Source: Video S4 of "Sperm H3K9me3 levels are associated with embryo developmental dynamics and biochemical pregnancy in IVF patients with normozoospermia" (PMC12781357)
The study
The authors measure the histone mark H3K9me3, relative to total histone H3, in surplus sperm from men with normal semen values whose partners undergo IVF. They compare it with time-lapse records of the resulting embryos and with treatment outcomes.

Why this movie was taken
It is one of four example movies for the scoring of nucleolar precursor bodies (NPBs), structures inside the pronuclei of the zygote. The scoring looks at where NPBs lie relative to the junction between the two pronuclei. One human zygote from routine IVF is filmed in an EmbryoScope time-lapse incubator (36.8 °C, 7% O2). No fluorescent marker is described; the image is greyscale. Single panel, labelled Well 3. The printed clock runs from 19.7 h to 23.7 h over 25 frames, about 10 min apart (the methods state 15 min); its zero point is not stated. The incubator records seven focal planes; which is shown is not stated. No scale bar.

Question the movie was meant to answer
Where are the NPBs within the pronuclei, and does their arrangement change over time?

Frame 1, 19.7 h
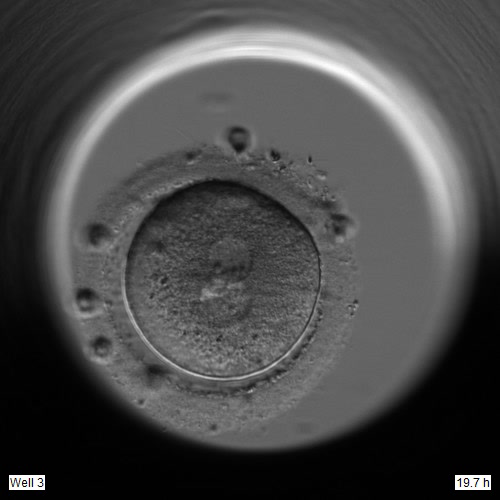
This is a fertilised human egg at the two-pronucleus stage, with the maternal and paternal genomes still in separate nuclear envelopes. The pronuclei show as two smooth, rounded areas pressed together near the centre of granular cytoplasm. In other work on human zygotes, a sperm-derived microtubule aster brings them together, and each replicates its DNA before the envelopes break down for the first mitosis. That they are already apposed means migration is essentially finished; DNA synthesis cannot be seen here.

NPBs are dense precursors of nucleoli, ringed by centromeric and pericentromeric heterochromatin, so their positions hint at how each genome is organised (PMC9853468). That is why the study compares them with sperm H3K9me3, a heterochromatin mark. The movie asks whether they gather at the junction and stay there. The two pronuclei already differ. One carries a larger dark body and a short row of smaller ones just inside the face touching its partner, while its far half is smooth, so its NPBs look polarised. The other shows uneven relief at the junction but also a faint dark body in its far half. An exact count is not possible in this focal plane.

The zona pellucida surrounds the egg, and the rounded bodies on its outer surface are probably leftover cumulus or corona cells; the smallest specks may include bound sperm. The egg membrane is smooth with no cleavage furrow, so the zygote is still before division. Polar bodies are not clearly resolved.

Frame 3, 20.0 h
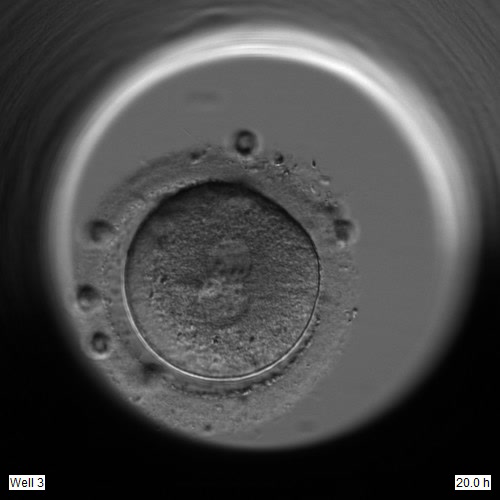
The two pronuclei stay intact and pressed together, and their NPBs are arranged differently. In one pronucleus, a short row of dark bodies and one larger body lie just inside the face touching its partner, and the far half stays smooth. In the other, several small bodies become distinguishable at 19.8 h, most of them toward the junction but at least one well into the far half; they are less distinct by 20.0 h. They are probably separate NPBs drifting slightly through the focal plane; nothing here establishes that they fused or dissolved.

The polarity of the first pronucleus fits heterochromatin and centromeres being held near the pronuclear interface, whereas the second looks only partly polarised. In other work on human and bovine zygotes, microtubules and dynein, acting through the nuclear envelope, gather chromosomes there, which helps the first spindle capture both genomes. Neither chromatin nor microtubules are visible here.

The zona and its attached cells turn slightly together, so this is passive rotation of the whole egg. The pronuclear outlines persist, so envelope breakdown has not begun.

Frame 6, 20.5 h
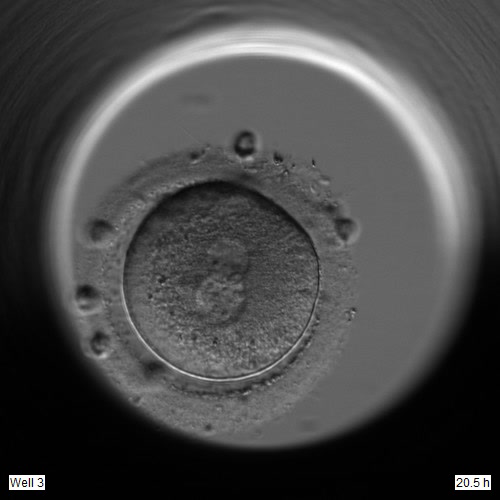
The zygote keeps one polarised and one partly polarised pronucleus, and both envelopes remain intact and apposed. In the polarised one, the row of dark bodies loses its crisp spacing and merges into a darker clump at one end of the junction, while the larger body at the other end stays in place. The dark material therefore remains on the junctional side and the far half remains empty; part of the clump may be the shaded rim of the pronucleus.

In its partner the outline sharpens. Small NPBs lie toward the shared face, one of them in nearly the same place since 19.8 h, but a ring-like body also stands out in the far half at 20.3 h. The NPBs of this pronucleus thus occupy both halves.

The cells on the zona barely move meanwhile, so the changes arise mostly inside the egg rather than from whole-egg rotation. In other human zygotes NPBs migrate within the nucleoplasm at about 4 µm per hour (PMC9853468), so movement is plausible, but one focal plane cannot separate it from a slight tilt of the pronuclei. Both envelopes still bound their genomes, so mitotic entry is not yet visible.

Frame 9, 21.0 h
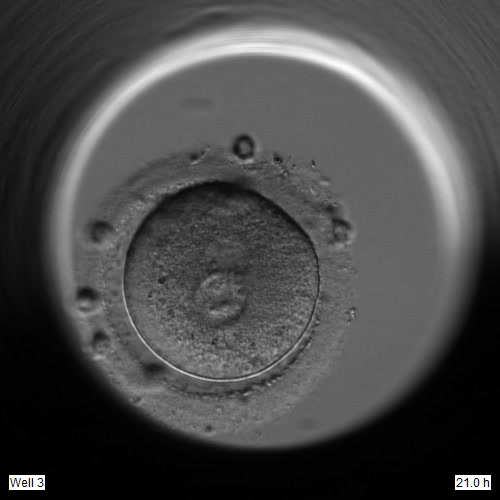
The better-outlined pronucleus is reorganising inside, or turning to present another side, and more NPB-like structure shows in its far half. A ring-like body lies there at 20.8 h beside a dark band, and by 21.0 h the band is accompanied by two dark marks. The band could be NPBs lined up or merging, or a fold in the envelope; this view cannot tell which. Meanwhile a body near the junction holds its place, seen at 21.0 h within a rounded bright form. This pronucleus therefore has NPBs in both halves, as it did earlier, and is not becoming polarised.

Its partner keeps its dark bodies along the shared face through 21.0 h, again as a row, and its far half stays smooth. Its disc is only faintly outlined, but its contents do not fade, so there is no sign of envelope breakdown. The two genomes thus seem to be organised differently side by side, although which pronucleus is paternal cannot be told. The zygote still appears to be before mitosis.

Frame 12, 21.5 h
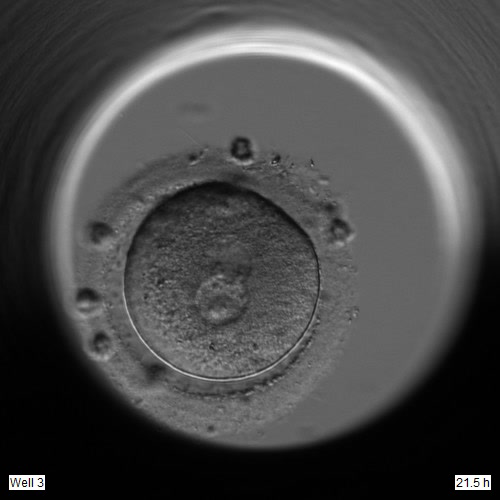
The two pronuclei remain intact and apposed, and the first sign of cytoplasmic reorganisation appears at the cortex. Earlier the granules lay inward of a smoother cortical zone on one side, the halo that in other zygotes is taken to mark microtubule-organised transport of cytoplasmic components toward the centre (PMC8620661). From about 21.2 h the outer zone becomes coarser, and by 21.5 h a small dark granule at its inner edge has begun to move outward. This probably marks the start of granules returning to the cortex, while both pronuclei are still whole.

In the better-focused pronucleus the rounded bright form loses contrast by 21.2 h, but the body inside it remains, and the band in the far half softens into a broad uneven patch by 21.5 h. The fading is therefore of relief more than of NPBs; a slow tilt, a shifting envelope fold or mobile NPBs could each explain it, and fusion is not shown. Its partner still holds its dark bodies beside the junction, with an empty far half, and remains the more polarised of the two.

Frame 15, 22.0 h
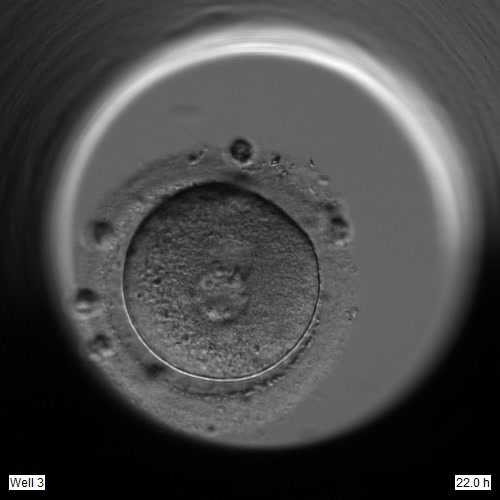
The zygote keeps both pronuclei while its granules move outward into the clear cortical zone: a small dark granule covers about 3% of the egg's diameter toward the membrane between 21.5 and 22.0 h. In other human zygotes this return of granules takes roughly 1.7 h (PMC8620661). Here it is under way before either envelope shows breakdown.

NPBs stand out more clearly. In the better-focused pronucleus the ring-like body near the junction at 22.0 h lies where a dark body was already visible at 21.5 h, so it has probably come into better focus rather than formed by coalescence. Two separate bodies also become distinct in the far half by 21.8 h and persist at 22.0 h. This pronucleus is therefore only partly polarised.

Its partner's dark bodies now sit mainly in a cluster at one end of the junction, with smaller ones at the other end. Most lie outside the rounded outline of the better-focused pronucleus, so they probably belong to the partner, although one or two on the boundary cannot be assigned. The partner shows a smooth, well-defined disc with an empty far half, so its envelope looks intact. Mitosis has not visibly begun.

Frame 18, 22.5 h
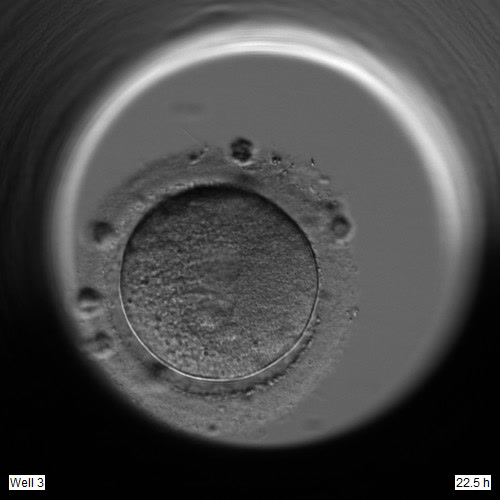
The zygote is now probably entering its first mitosis, with both pronuclear envelopes breaking down almost together. At 22.2 h both pronuclei are still visible, one with dark NPBs only along the junction and the other with bodies in both halves. By 22.3 h the second has begun to lose its inner detail and its edge softens, while its partner keeps a clear disc and dark junctional bodies. By 22.5 h the outlines and NPBs of both are largely gone, leaving faint smooth patches. The two thus fade within about 10 min of each other. The egg membrane and attached cells stay sharp, so simple defocus is less likely, though it is not excluded.

In other work, CDK1 activity disassembles the lamina and nuclear pores, NPBs dissolve as chromosomes condense, and microtubules reach both genomes; none of these is visible here. Junctional NPBs persist until shortly before apparent breakdown, without visible fusion into a lasting row.

The granules' outward movement speeds up and the clear zone narrows sharply. Between 22.2 and 22.3 h the whole egg also shifts within the zona by about 1% of its diameter, toward the side where the zone is filling, and the pronuclear pair moves further the same way. This fits the cytoplasm and cortex reorganising for mitosis. No cleavage furrow has formed.

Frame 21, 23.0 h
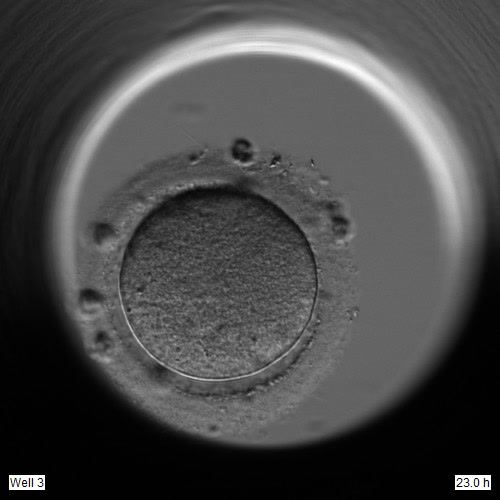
The zygote has now lost the last visible traces of its pronuclei, which strengthens my reading that the envelopes broke down and it entered its first mitosis. The smooth remnants at 22.5 h are barely discernible at 22.7 h and gone by 22.8 h. Fine granular cytoplasm fills their place at 23.0 h, while the egg membrane stays sharp. Nucleoplasm has probably mixed with cytoplasm, letting organelles enter the former pronuclear area.

No nucleolar precursor bodies reappear, so their arrangement can no longer be scored. The parental chromosomes should now be gathering on a forming spindle; in bovine zygotes two separate microtubule arrays form first, one around each genome (PMC8563290). Neither chromosomes nor spindle is visible here.

Granules are now nearly even out to the cortex, and the clear zone has largely disappeared. Two dark granules near one side creep along the membrane while another deeper down hardly moves, suggesting local cytoplasmic movement rather than whole-egg rotation. No furrow has formed, so cytokinesis has not visibly begun.

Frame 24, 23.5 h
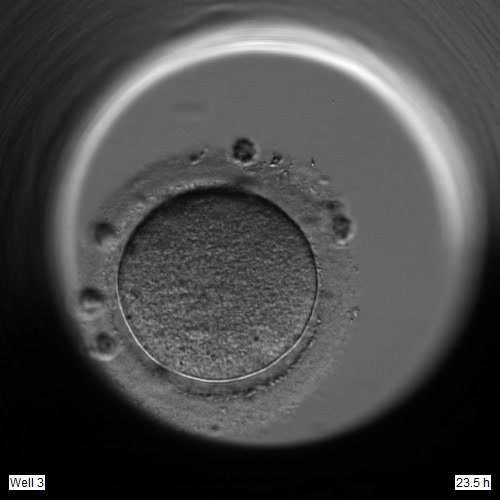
The zygote stays in apparent mitosis, probably still assembling its spindle or aligning chromosomes, with no visible step toward division. Neither pronuclear outlines nor nucleolar precursor bodies return in the hour since they faded at about 22.5 h. Such sustained absence, with the egg membrane still sharp, makes a passing loss of focus less likely and favours true envelope breakdown. In other human zygotes, first cleavage usually follows breakdown by two to three hours, so a round, unfurrowed egg is expected now. The spindle, chromosomes and any delay in joining the parental genomes cannot be seen.

The cytoplasm still moves slowly: one dark granule keeps sliding along the membrane, while a neighbouring cluster approaches the cortex and fades in the last 10 min, probably leaving the focal plane. A deeper granule barely shifts. Slow cytoplasmic flow or cortical movement could carry the peripheral granules, and neither motor activity nor the cytoskeleton is visible. Slight fluctuations in the egg's outline do not show elongation.

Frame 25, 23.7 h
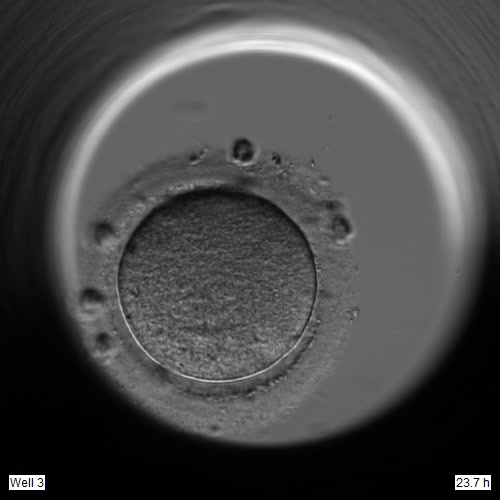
The zygote remains in apparent mitosis as the movie ends, with no pronuclei, no nucleolar precursor bodies (NPBs) and no cleavage furrow. The egg stays nearly round, its long axis only 2 to 3% longer than its short one, so there is no sign of the elongation that can precede cleavage. That is expected, since in other human zygotes the furrow appears a median of 165 min after pronuclear breakdown (PMC9643329), and only a little over an hour has passed here. The dark granule that had been sliding along the membrane now stays put, and the deeper one softens without moving, so cytoplasmic movement has no clear direction in this last interval.

The two pronuclei therefore differed until shortly before apparent envelope breakdown at about 22.5 h. One held its NPBs along the junction with an empty far half, while the other had bodies in both halves, including one near the junction that stayed almost in place from 19.8 to 22.2 h. Details of the pattern varied between frames, but one focal plane cannot separate NPB movement from pronuclear tilt. A lasting aligned row was not shown. This movie cannot link that arrangement to sperm H3K9me3 or to how accurately the parental chromosomes will segregate.

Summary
The zygote holds its maternal and paternal genomes in two separate pronuclei until mitosis lets the spindle apparatus gather them. In other human zygotes, microtubules and dynein draw chromatin and associated NPBs toward the pronuclear interface; none of that machinery is visible here.

The pronuclei are already pressed together at 19.7 h and stay visible to about 22.3 h, and they are organised differently. One keeps its dark NPB-like bodies on the junctional side throughout, as a short row at 20.0 h that later becomes clusters, and its far half stays smooth. The other has bodies in both halves from the start: one near the junction stays almost in place from 19.8 to 22.2 h, and others recur in the far half from 19.7 h onward.

From about 21.2 h granules begin to move into the clear cortex, well before the pronuclei change. Outlines and NPBs fade within about 10 min of each other at 22.3 to 22.5 h and are gone by 22.8 h while the egg membrane stays sharp, so the envelopes probably broke down and mitosis began. No furrow has formed by 23.7 h, and the egg remains nearly round.

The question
The movie answers this partly. In one pronucleus the NPBs lie at the junction from 19.7 h until breakdown, and none is seen in its far half. In the other they lie in both halves throughout, so the zygote as a whole is not fully polarised and does not become so. The broad arrangement is therefore stable over about 2.5 h, while its details change: the row loses its spacing and clusters toward the ends of the junction, and far-half bodies come and go within 10 to 30 min. One focal plane cannot separate NPB movement from pronuclear tilt or refocusing, shading at the pronuclear rim adds to the dark clusters, and one or two bodies on the boundary cannot be assigned. I therefore cannot count NPBs, confirm fusion or report a lasting aligned row.

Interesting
1. The clear cortical zone starts to fill at about 21.2 h, an hour before the pronuclei fade, speeds up at 22.3 h and is nearly even by 22.8 h. In other human zygotes the return of granules takes a similar 1.7 h (PMC8620661). Organelles may be released from a pronucleus-centred array as microtubules reorganise, so the cytoplasm may prepare for mitosis before the envelopes open. I am confident of the order, not the cause. Live tubulin and mitochondrial labels, with mild microtubule disruption in donated research zygotes, would test it.

2. The egg shifts within the zona by about 1% of its diameter in one 10 min step at 22.2 to 22.3 h, just as the pronuclei start to fade, and keeps drifting slowly afterwards. The pronuclear pair moves further in the same direction, while the egg's cross-section changes little and it does not elongate. Cortical tension or bulk cytoplasmic flow may change at mitotic entry, although a passive shift is possible. I am fairly sure of the step, not of its cause. Shorter frame intervals, three-dimensional outlines and myosin imaging or inhibition would help.

3. The two pronuclei are differently polarised for hours, yet they fade almost together. Chromatin organisation may differ between the genomes while a shared cytoplasmic signal times breakdown. I am confident of the asymmetry in this focal plane, but not of which pronucleus is paternal. All seven focal planes, plus parental-specific chromatin labels and a CDK1 activity reporter, could test this.

